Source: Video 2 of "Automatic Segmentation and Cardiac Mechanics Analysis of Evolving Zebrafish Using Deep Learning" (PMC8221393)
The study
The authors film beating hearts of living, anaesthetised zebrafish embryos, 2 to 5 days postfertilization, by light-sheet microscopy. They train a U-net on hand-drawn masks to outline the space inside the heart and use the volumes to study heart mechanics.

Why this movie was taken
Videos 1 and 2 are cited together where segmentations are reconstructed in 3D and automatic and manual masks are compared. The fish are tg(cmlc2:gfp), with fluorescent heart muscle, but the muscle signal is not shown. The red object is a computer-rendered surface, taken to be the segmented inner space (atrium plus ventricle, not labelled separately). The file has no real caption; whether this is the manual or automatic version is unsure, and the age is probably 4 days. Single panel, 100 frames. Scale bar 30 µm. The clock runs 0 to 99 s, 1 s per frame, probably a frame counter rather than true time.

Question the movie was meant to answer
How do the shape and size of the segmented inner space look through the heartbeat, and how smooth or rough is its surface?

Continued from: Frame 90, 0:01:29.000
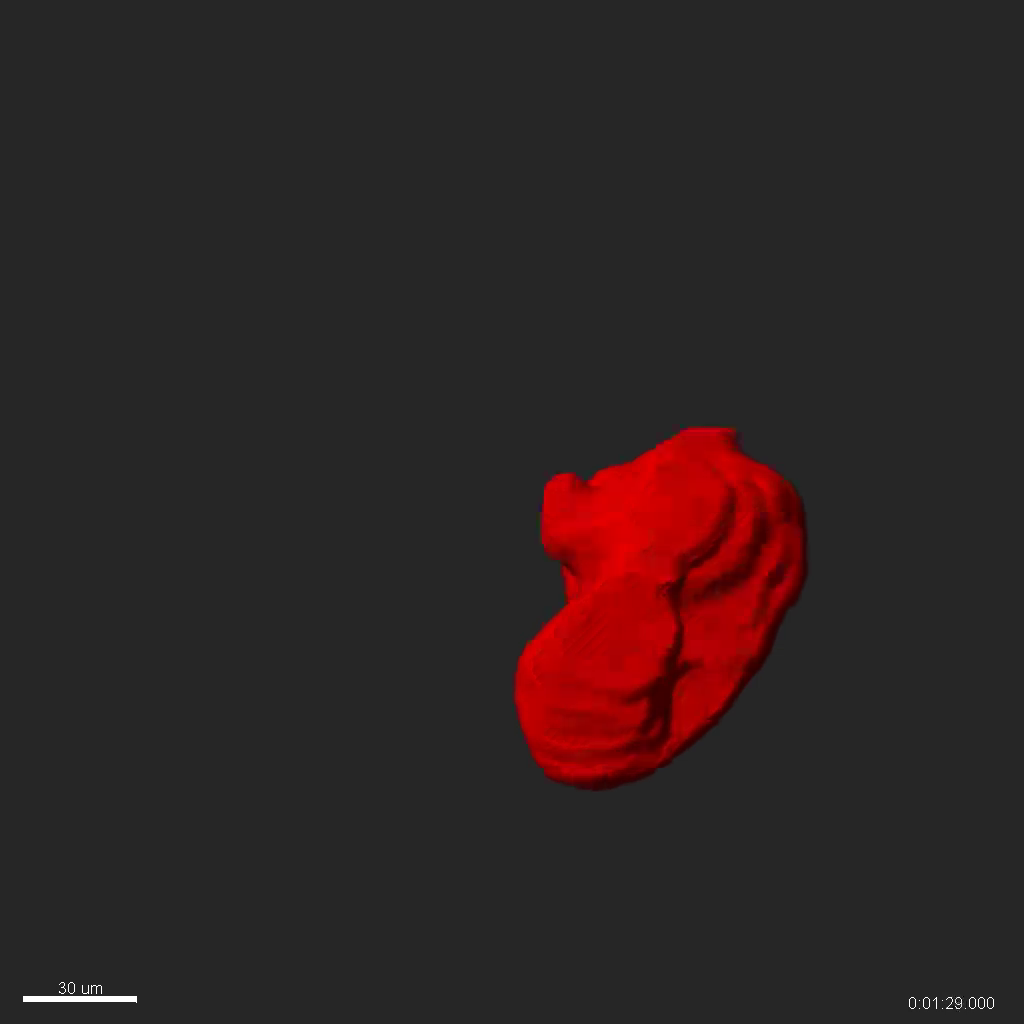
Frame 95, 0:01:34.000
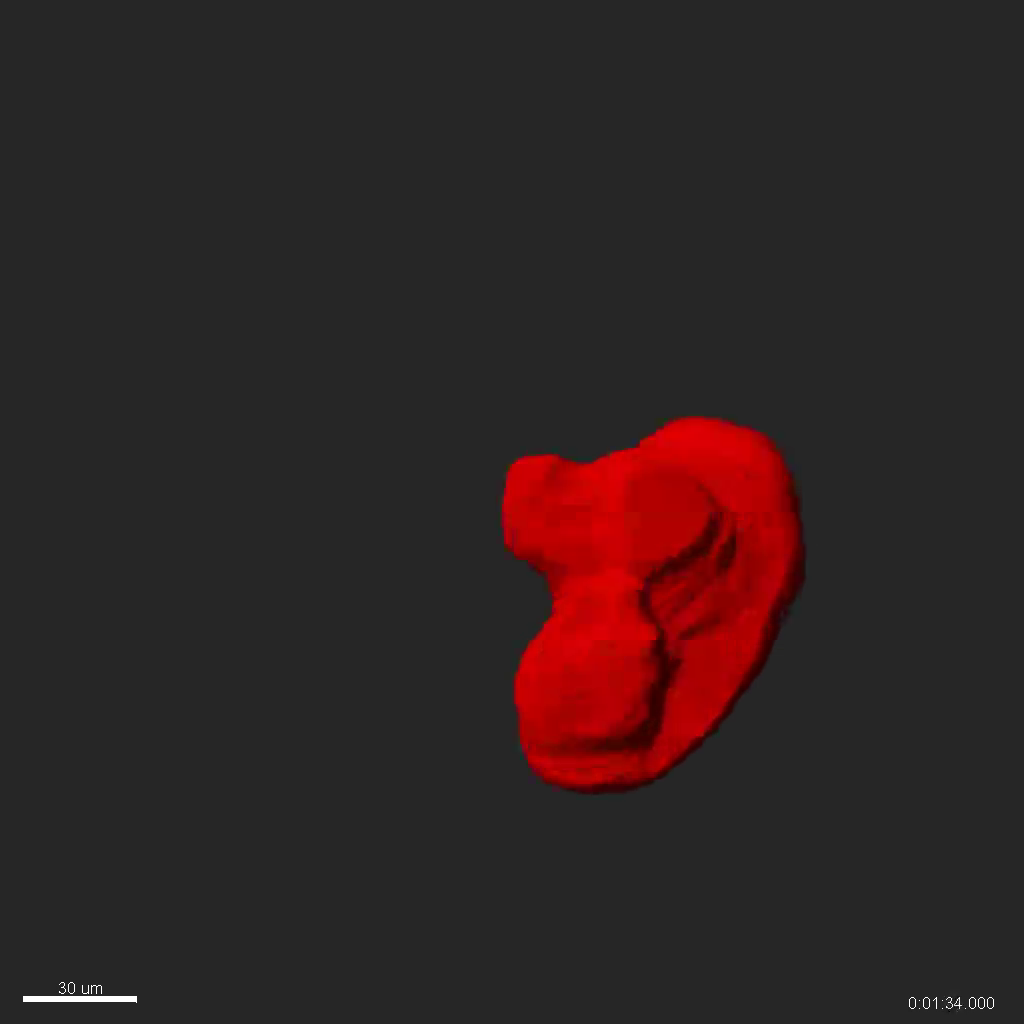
The ventricle receives its last diastolic volume, probably from atrial contraction, and is about to turn to its fourth systole. Its outlined area grows about 14% while the atrial outline in Video 3 falls by about 18%. The main body stays about 77 µm wide and total length, cap included, rises only from about 96 to 99 µm, so the added blood goes mainly into the upper body and shoulder near the AV projection. The same late surge closed the two earlier fillings.

The lower lobe's front relief narrows by about 5 µm beside the recess, and the waist above it tightens into a distinct neck. The AV projection reaches about 10 µm farther, in steps near clock 91 and 94, and broadens from about 22 to 27 µm. This third extension near the same phase supports an inlet distended by blood leaving the atrium, although the steps suggest that the mask's division between chambers moves too.

The flat cap merges into a broad, smooth dome. Late filling could round the shoulder, but mask inclusion is a rival explanation. The outer terraces look smoother as the picture blurs between sharp frames, so this is not evidence of a smoother wall.

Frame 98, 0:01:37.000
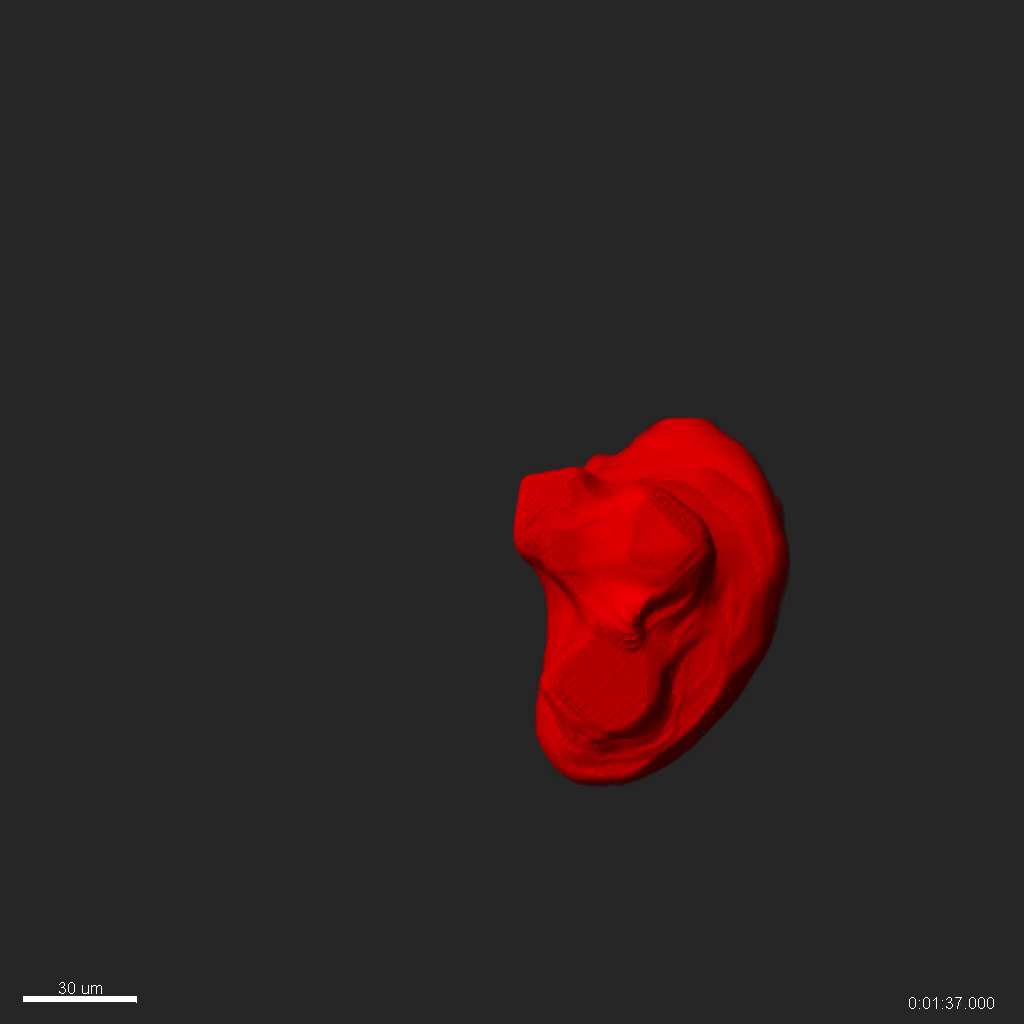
The ventricle has begun its fourth systole: shortening myocytes are probably squeezing its girth before its length. The main body narrows slowly at first, then faster, from about 76 to 67 µm, with the lower lobe's inner flank retreating about 6 µm and the outer wall about 4 µm. Total length falls only from about 99 to 97 µm. This matches the stage seen near clock 31 and 64, so the contraction sequence repeats about every 33 steps. The atrial outline in Video 3 grows by about 40% over the same steps, so the atrium relaxes as the ventricle starts to eject.

The AV projection reaches about 2 µm farther as narrowing starts, then retracts about 5 µm and thins. Ventricular pressure briefly bulging the inlet before it closes would fit, but the hatched facets leave mask truncation possible. The concave waist straightens as the lower lobe withdraws beneath it.

Outer-body terraces appear abruptly with image sharpness at clock 96. Their parallel spacing, and the stepped ridge between the lobes, suggest mask slices more than trabeculae.

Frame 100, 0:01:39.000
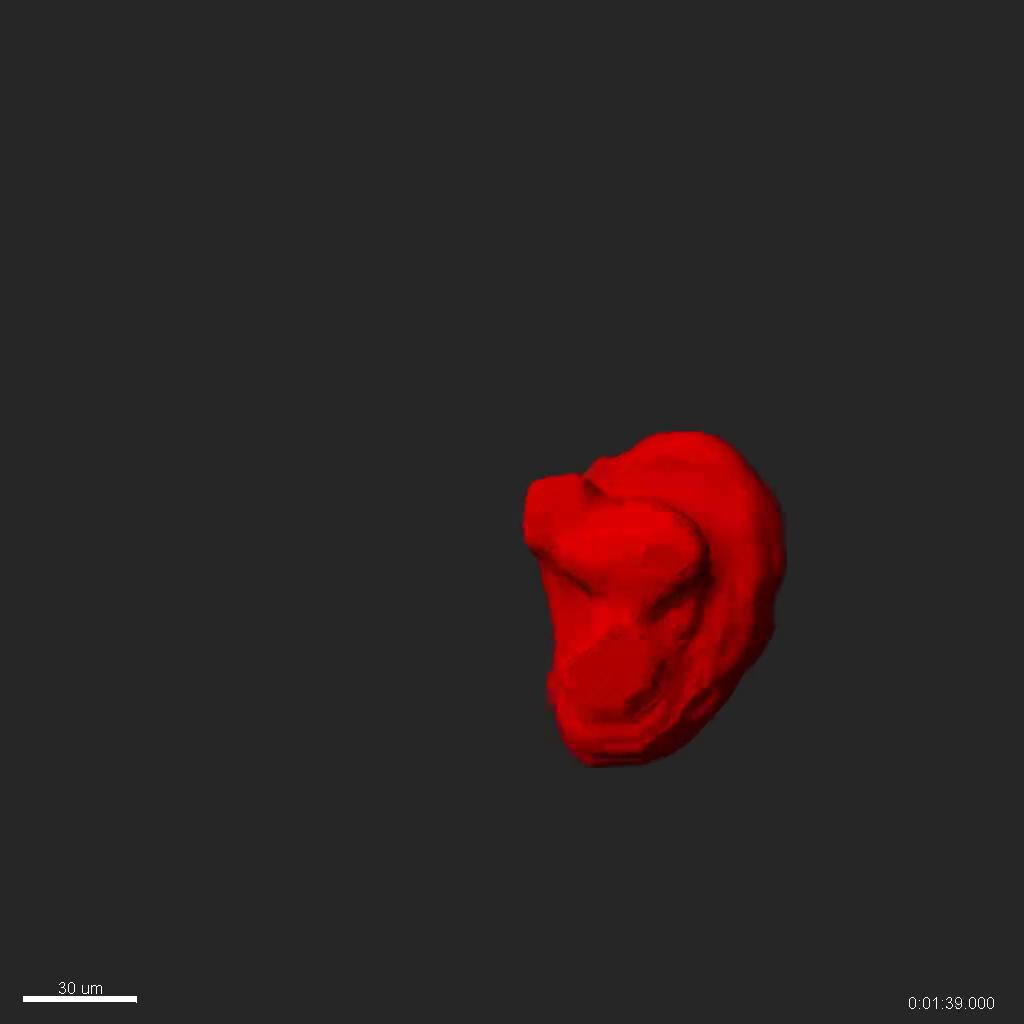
The ventricle is midway through its fourth systole when the movie ends: shortening myocytes are probably now pulling the wall in along the chamber's length as well as its girth. Cavity length falls from about 97 to 91 and then 88 µm, while the main body narrows from about 67 to 62 µm, mainly through the lower lobe's inner flank. The shoulder drops about 3 µm in the first step and then nearly stops, as the lower free end keeps rising. These dimensions match clock 65 to 66, so the beat still repeats every 33 to 34 steps, although the uncertain clock gives no heart rate.

The AV projection retracts about 3 µm and thins slightly, as an inlet closing during ejection would. The lower flat face shrinks as the lumen narrows.

Across beats, this one chamber, the ventricle, empties and refills reproducibly, and the atrium shown separately in Video 3 grows and shrinks in the opposite phase. Each filling has a rapid start, a slow middle and a late surge. The ventricle's outer surface is mostly smooth and the recess rougher; the final scalloping is partly compression, so trabeculae remain unproven.

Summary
The zebrafish heart moves blood by alternating myocyte shortening, which ejects it, with relaxation, which lets the chamber refill. The wall is not shown, so I infer those states from the blood space. This cavity is almost certainly the ventricle alone: the same paper's Video 1 shows what appears to be the same cavity joined to an atrium at the blunt projection, which is therefore the AV inlet. The ventricle is already emptying at clock 0 and is smallest near clock 5–6, 38–39 and 72, at about 59 by 50 µm. Each refilling has three parts: a rapid rise over about 8 steps, a slow phase of about 8–9 steps with only 5–6% gain in outlined area, and a late surge of 17–20%. It is fullest near clock 26–28, 61 and 94, about 78 µm wide, then empties over about 11 steps, narrowing before it shortens. A fourth emptying is midway at clock 99. The beat repeats about every 33 steps, but the uncertain clock gives no heart rate. The atrial outline in Video 3 changes in the opposite phase and falls fastest around the late surge, so atrial contraction probably tops up the ventricle. In zebrafish embryos, early suction-driven and later atrial filling waves have been described (PMC2773122). If volumes were assembled by phase-matching slices, some regularity could be imposed.

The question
The movie answers this partly. Shape and relative size are clear: the lumen goes from a full, broad-lobed form (clock 26–28) to a compact, bent one (clock 36–39), then refills. Projected length falls by roughly a third and outlined area by about 60%, but one viewing angle gives no volume or ejection fraction. The surface is smooth over most outer contours and rougher in the recess, with oblique clefts at clock 47 and 77. Terraces and hatched flat faces at clock 24–25, 60, 84 and 96 look like mask slices. The picture sharpens every 12 frames and blurs between, so texture is comparable only between sharp frames, and anatomical roughness remains unresolved. Video 1 has a slightly larger mask, cut at one edge of the volume, but nothing here shows which mask is manual or automatic.

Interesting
First, the cavity narrows before it shortens (clock 28–33, 61–66 and 94–99). This could reflect fibre orientation or activation order. I am fairly confident of the sequence, less so of the cause, because twisting or tilting could mimic it. Calcium imaging with myocyte tracking in 3D would test it.

Second, filling resumes late in diastole, mainly in the upper body beside the AV inlet (clock 24–28, 56–61 and 89–94), where the inlet also broadens. It narrows again during ejection, and the neck between the chambers in Video 1 does the same. Confidence is high for the timing and the inlet's identity, moderate for atrial contraction as the cause, since the mask's division between the chambers also shifts. Blocking atrial contraction, or tracking blood cells through the canal, would test it. A shoulder knob seen early in each filling (from clock 8, 42 and 74) is probably at the outflow end, with low confidence.

Third, refilling is uneven: the shoulder spreads first, then the lower lobe, whose inner side expands most through mid-filling. This could mean regional differences in stiffness, relaxation or inflow direction. Confidence is moderate for the pattern and low for the mechanism. Regional wall strain measured alongside flow, with and without slowed contraction, would test it.

